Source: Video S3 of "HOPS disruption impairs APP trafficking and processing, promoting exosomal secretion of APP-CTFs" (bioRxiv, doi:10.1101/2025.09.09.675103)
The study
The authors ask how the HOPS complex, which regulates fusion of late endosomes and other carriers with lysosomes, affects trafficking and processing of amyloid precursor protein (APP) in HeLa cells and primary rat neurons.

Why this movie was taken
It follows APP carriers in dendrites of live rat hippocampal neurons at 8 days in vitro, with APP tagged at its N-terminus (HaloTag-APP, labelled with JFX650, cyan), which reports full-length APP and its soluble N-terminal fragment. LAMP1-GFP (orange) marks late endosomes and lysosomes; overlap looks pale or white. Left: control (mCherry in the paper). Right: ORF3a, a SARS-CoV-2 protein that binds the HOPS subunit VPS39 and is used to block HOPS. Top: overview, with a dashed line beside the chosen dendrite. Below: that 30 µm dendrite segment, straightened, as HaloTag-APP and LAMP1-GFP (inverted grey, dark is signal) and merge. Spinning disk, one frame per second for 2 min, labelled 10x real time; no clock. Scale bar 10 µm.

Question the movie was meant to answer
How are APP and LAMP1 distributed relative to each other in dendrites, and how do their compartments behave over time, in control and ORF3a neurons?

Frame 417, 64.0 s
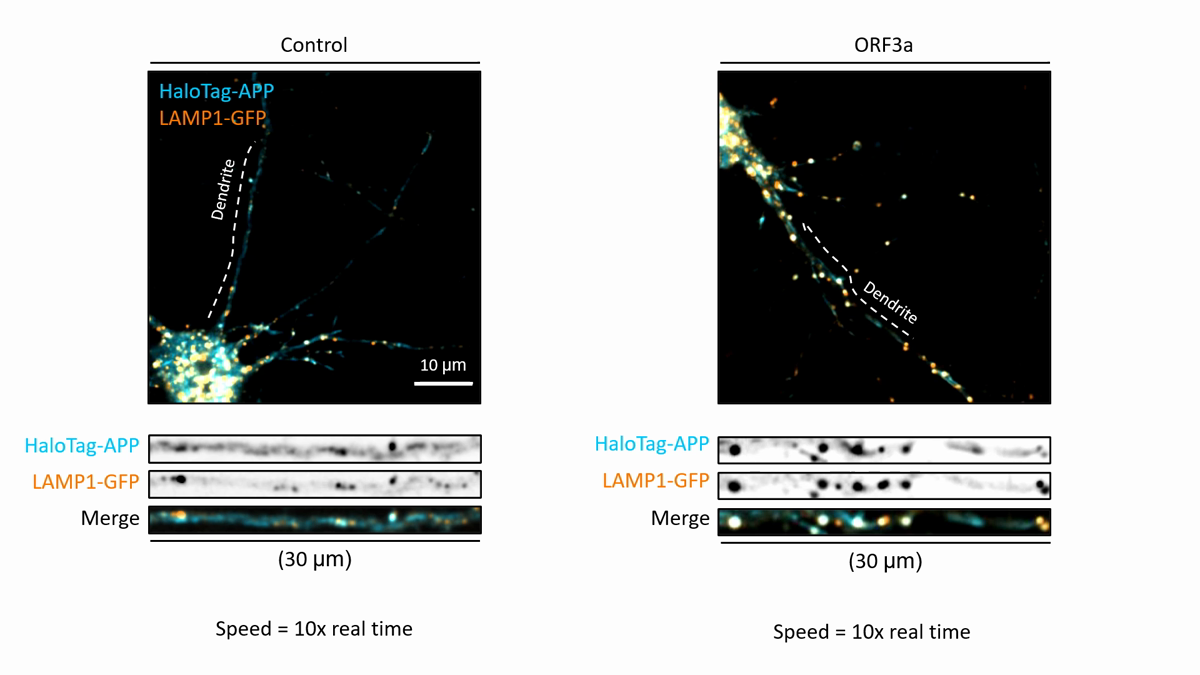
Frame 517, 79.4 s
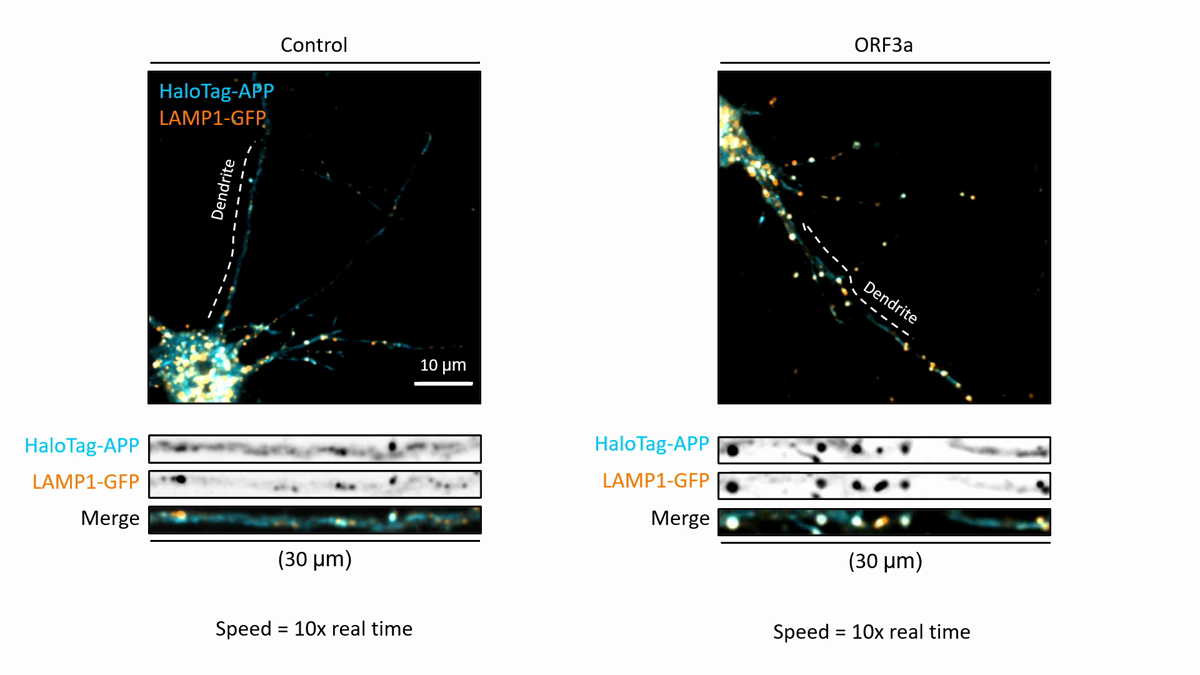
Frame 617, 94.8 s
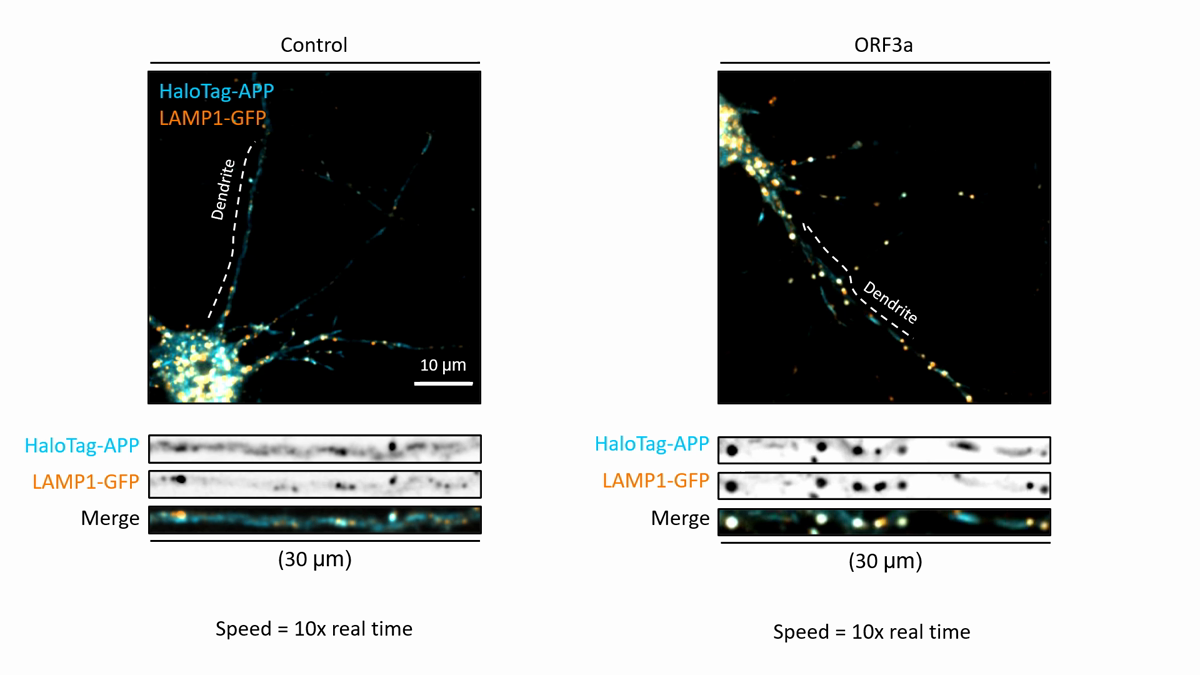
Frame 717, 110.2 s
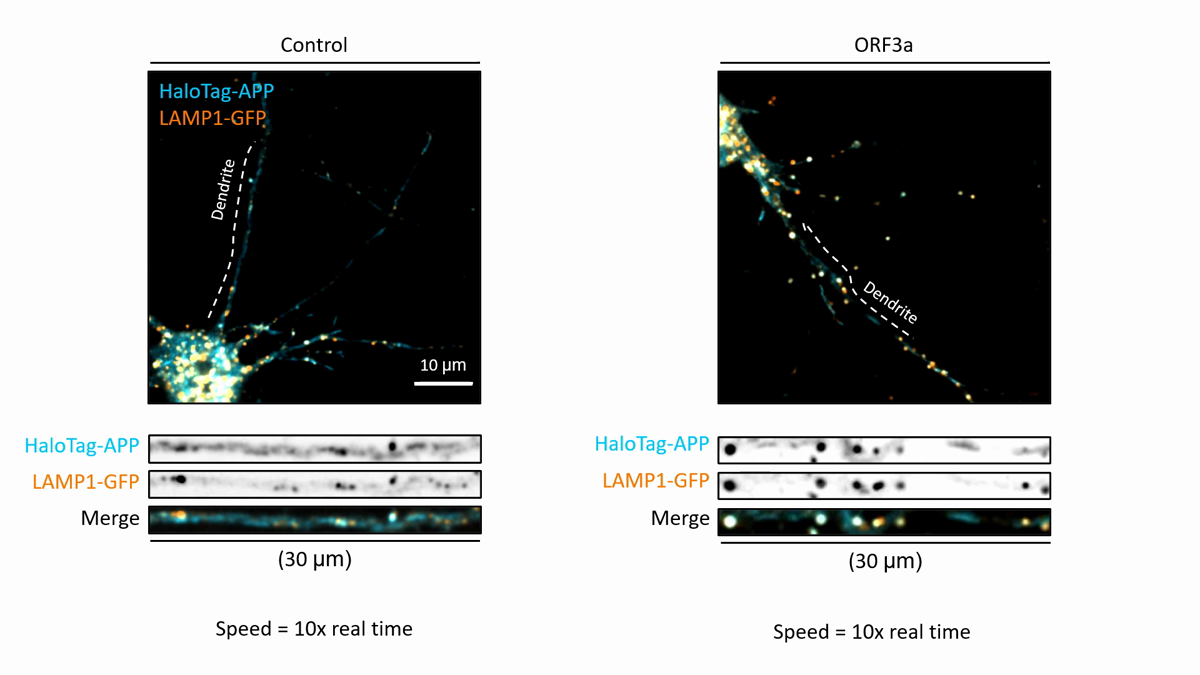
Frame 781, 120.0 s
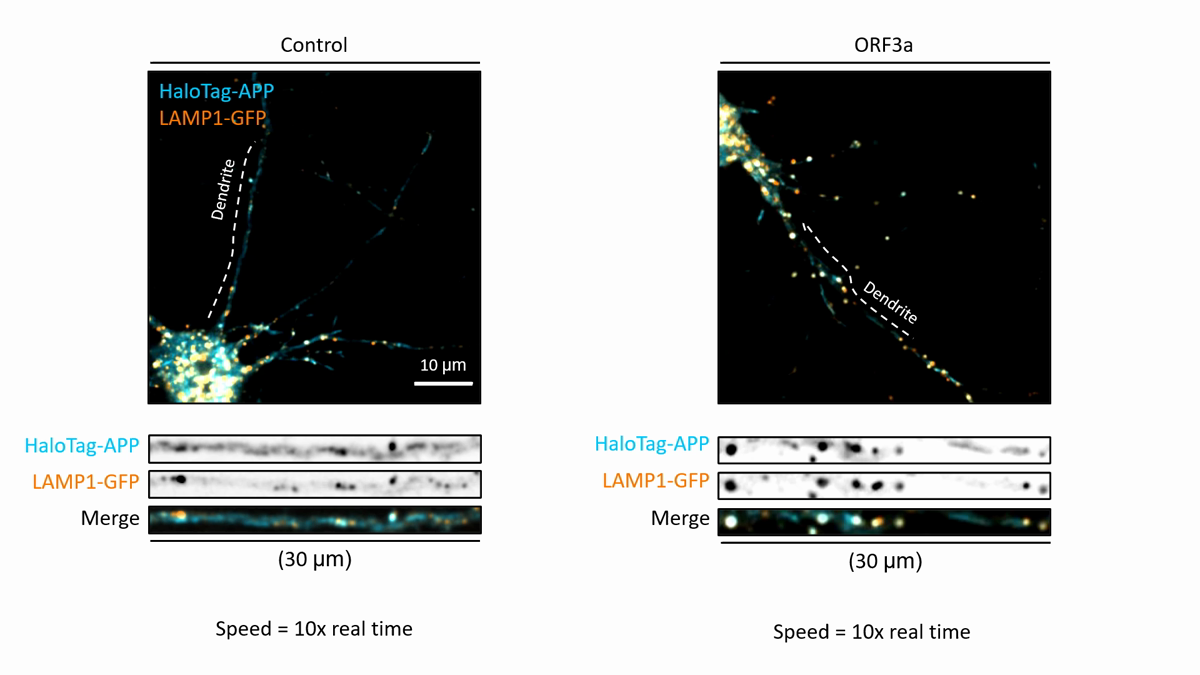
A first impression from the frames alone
Immobility under ORF3a is selective for the large bodies. The large bodies keep their positions while small LAMP1 organelles leave, pass them, reverse and reach the outer end within the same stretch. Tracks and motors therefore still work locally. Swelling or drag, tethering to ER or cortex, or altered motor recruitment on APP-loaded endolysosomes could each explain this. Failed fusion alone does not predict immobility. The control's anchored organelle shows that immobility is not unique to ORF3a.

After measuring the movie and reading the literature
Big lysosomes stall; size selectivity does not repeat
In one ORF3a dendrite the large APP-loaded lysosome-like bodies stay put while a few small ones run, but in the paper's second ORF3a dendrite small ones are stationary too, so the stall is not shown to depend on size.

What cannot be tested here comes first: there is no second dendrite per construct, no Rab7, Arl8b, actin or viability marker, and no VPS39 mutant with motility. Cause is therefore open.

The first reader noticed that under ORF3a the big lysosome-like bodies sit still while small ones move, and concluded that immobility is selective for the large bodies. The movie needs a timing correction: its panels play in sequence, so the quoted frames are the last ~85 s of a 120 s ORF3a clip, beside a frozen control.

Within this dendrite the description largely holds. Five of five large bodies stay within 0.61 µm, without stage drift. One small LAMP1 spot leaves the neighbourhood of the 14.4 µm body and travels about 12 µm outward; a different, faint one goes out and back. 'Pass' is weaker than stated: the runner goes by one body about 1 µm to the side, along the strip edge, and the reverser passes none. Only three of 21 tracks range 2 µm or more, and one of those is middle-sized.

The inference does not repeat: it holds in 1 of 2 ORF3a dendrites. In the C-terminal APP movie 0 of 27 LAMP1 tracks range 1 µm, including 0 of 8 under 0.7 µm. Control tracks of matched apparent size usually move, 16/18 and 18/26 against 1/9 and 0/12 under ORF3a, and one 1.08 µm control body covers 4 µm. Some control bodies are parked, at 21.5 µm and nearly so at 1.1 µm, so parking is not unique to ORF3a. APP content does not separate mobile from immobile, though saturation limits that test.

The best reading is broad stalling of LAMP1 organelles in both ORF3a dendrites, with a few runners in one. That tracks and motors partly work there is supported, unless the runner is in a neighbouring neurite. One untested cause is the Rab7 hyperactivation known from HeLa cells, where ORF3a lowers the mobility of Rab7 but not Arl8b vesicles. Drag is less likely but not excluded: swollen lysosomes elsewhere keep active transport, whereas enlarged ones in neuron somata move less. Actin anchoring and poor dendrite health remain open.

The paper says 'mostly stationary'. Fig. S3E plots this same dendrite, moving tracks included, without comment; Fig. 6H shows thin LAMP1 lines as vertical as thick ones. The finding is an unremarked part of a published kymograph, resembling a known ORF3a effect. Interest is low.

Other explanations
Rivals overlap and need not sum to one.
1. Size, drag or crowding (first reader), 0.2. For: the S3 ORF3a trend. Against: small organelles stationary in S2 ORF3a; a control body of 1.08 µm covers 4.05 µm and 4 of 6 S2 control tracks >0.95 µm range >=1 µm (S3 control had none that large); swollen lysosomes keep active transport (PMC3908945), though not in thin dendrites. Not excluded.
2. Sick or beaded dendrites, 0.3. For: beaded look with dark gaps, creep of several bodies, VPS41 knockdown fragments neurites (Fig. S3C-D). Against: runs persist in S3; no viability marker either way.
3. Actin/myosin Va anchoring, 0.1. For: PMC6669925 and the parked control body. Against: no actin label; those cells are older.
4. Long runner lies in a crossing or bundled neurite, 0.2. For: ~1 µm lateral offset. Against: it returns to the strip axis and reaches the 27.5 µm organelle. If true, the claim that tracks work locally fails.
5. Drift, repeated frames or frozen panel: excluded for the ORF3a half (drift <=0.03 µm; new images about every 3 file frames). The linker finds 21 and 22 tracks >=2 µm in the controls.

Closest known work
Nearest, opened: PMC10918171: in HeLa, ORF3a significantly lowers mobile fraction and speed of Rab7 vesicles, while Arl8b vesicles are modestly, not significantly, more mobile; LAMP1/Rab7 compartments are enlarged. Same: one late-endosomal class stalls while another moves. Differs: HeLa, perinuclear; split by identity, not size; no APP. Left as new: only an unmarked resemblance in one neuronal dendrite.
PMC3908945 (opened): doubled lysosome diameter lowers diffusion but not active transport; non-neuronal, sucrose swelling.
PMC6669925 (opened): dendritic lysosomes stall at actin patches, some >=1 min, via myosin Va; no ORF3a.
PMC8302662 (opened): enlarged LAMP1 lysosomes less motile in neuron somata after ER-tubule loss; favours a size link; different cause and place.
PMC10035078 (opened): blocking dynein halts both directions of Rab7 late endosomes in dendrites; RILP overexpression locks Rab7 active; no ORF3a.
PMC11809577 (abstract only): VPS41 and LAMP carriers; a possible identity for movers.

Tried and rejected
Frozen frames: real (panels play in sequence) but do not explain the ORF3a result. Stage drift: excluded. APP content as predictor: no consistent relation at matched area in the overview (APP-high vs APP-low recurrence: S3 ORF3a 0.54/0.56 and 0.81/0.92; S2 ORF3a 0.92/0.87 and 0.95/0.96).
Measurements against a clean size or stalling story: S3 ORF3a largest overview blobs recur less (0.76) than 1.15-1.5 µm ones (0.93), probably merged clumps near the soma; S2 ORF3a >0.98 µm bin recurs at 0.8-0.9 even at lag 1, crowding rather than motion; spots below 0.5 µm recur only 0.59-0.63 at one frame in three strips, so flicker inflates apparent mobility there; faint APP tracks still move in S2 ORF3a; control bodies at 21.5 and 1.1 µm are nearly parked.
Automatic tracking of the large control mover in a check jumped between spots and was discarded. No paper on ORF3a and lysosome motion in dendrites was found. No further test was run after the first draft: the call budget was nearly spent.

